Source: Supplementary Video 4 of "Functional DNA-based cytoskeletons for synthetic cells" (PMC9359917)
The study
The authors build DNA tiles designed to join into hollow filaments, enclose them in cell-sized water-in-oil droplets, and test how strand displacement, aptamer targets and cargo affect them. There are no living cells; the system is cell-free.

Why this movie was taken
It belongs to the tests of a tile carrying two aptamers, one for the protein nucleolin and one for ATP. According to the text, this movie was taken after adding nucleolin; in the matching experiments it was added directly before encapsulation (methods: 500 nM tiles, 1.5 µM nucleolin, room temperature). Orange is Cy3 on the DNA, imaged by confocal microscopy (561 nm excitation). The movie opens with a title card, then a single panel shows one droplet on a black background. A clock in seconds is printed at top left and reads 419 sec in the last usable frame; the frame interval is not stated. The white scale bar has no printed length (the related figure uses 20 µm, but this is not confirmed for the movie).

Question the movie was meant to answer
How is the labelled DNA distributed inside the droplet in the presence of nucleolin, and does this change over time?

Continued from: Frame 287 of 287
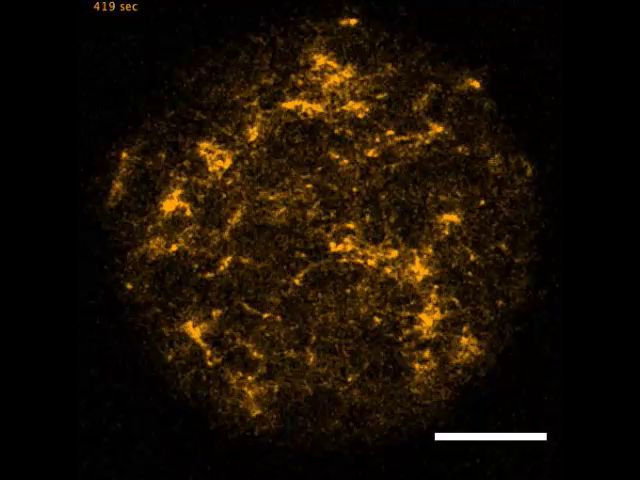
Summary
DNA tiles join by base pairing into hollow filaments, a cell-free mimic of a cytoskeleton, inside a water-in-oil droplet. Each tile carries aptamers for nucleolin and ATP, so nucleolin could strain, coat or bridge filaments. From the start of recording, Cy3-labelled DNA forms threads and dense clusters above a dim haze. Threads disappear and return within seconds, probably through thermal motion across the focal plane, while the main clusters keep roughly their places, as entangled or linked filaments would. The middle of the upper band thins by 25 to 53 seconds, regathers into a dense mass by about 121 seconds and repeatedly repacks, then loses about half its brightest area between 324 and 378 seconds. From about 248 seconds the branched tangle's centre-facing arm thickens into a bundle that swings as a unit, then loosens and tightens. A compact knot forms beside the tangle by about 300 seconds, the inner lower clump fades from about 230 seconds, and a lower edge clump brightens after 355. At 419 seconds the upper mass has split and a curved thread extends from the bundle, but the network remains assembled.

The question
The movie partly answers it. With nucleolin reportedly present, the labelled DNA is uneven: threads, bundles and clusters sit above a diffuse haze, without a continuous rim, though a few patches lie at the droplet edge. DNA moves between places, but by one fixed brightness threshold dense DNA covers about 17% of the droplet section at both start and end, and the haze shows no clear rise. The bundle at 311 seconds and the curved thread at 419 show that long polymers survive. The movie cannot show what nucleolin caused: the protein is not imaged, there is no matched nucleolin-free droplet, and early effects may precede recording. Clusters alone are weak evidence of bridging, because in the paper's Video 2 filaments with the ATP aptamer, captioned without any mention of nucleolin, also gather into clusters, over tens of minutes; toehold filaments in Video 1 are spread more evenly. The haze could include free tiles, short filaments or out-of-focus DNA, and dissolving the DNA lost from the upper mass would raise it by only a few percent, so partial disassembly cannot be excluded.

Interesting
First, the central bundle loosens and retightens without dispersing (336 to 410 seconds). Its filaments may be held by weak, exchangeable contacts or by entanglement. I am fairly confident of the pattern in this plane, but not of the cause. Fast volumetric imaging with labelled nucleolin, compared with aptamer-free tiles, would test it.

Second, clusters stay in place while threads between them move, and between about 150 and 240 seconds the interior pattern turns together by about 6 degrees. This suggests a loose, gel-like network. Confidence is moderate, because large clusters diffuse slowly even when unlinked, and rotation of the droplet or its fluid would also turn them together. Tracking beads among the filaments, and photobleaching single clusters, would separate elastic linkage from slow diffusion.

Third, DNA probably sticks to the surfactant layer in places. One edge patch can be followed from 0 to 419 seconds, a second from about 152 seconds, and a third grows at the left edge into a strand lying along the boundary by 385. The first slides about 9 degrees along the edge between 41 and 121 seconds while the interior does not turn, so it is mobile and does not seem to anchor the network. Confidence in persistence is high, in true adhesion moderate, because contact is not resolved. Labelling the interface and changing the surfactant or salt would test attachment.

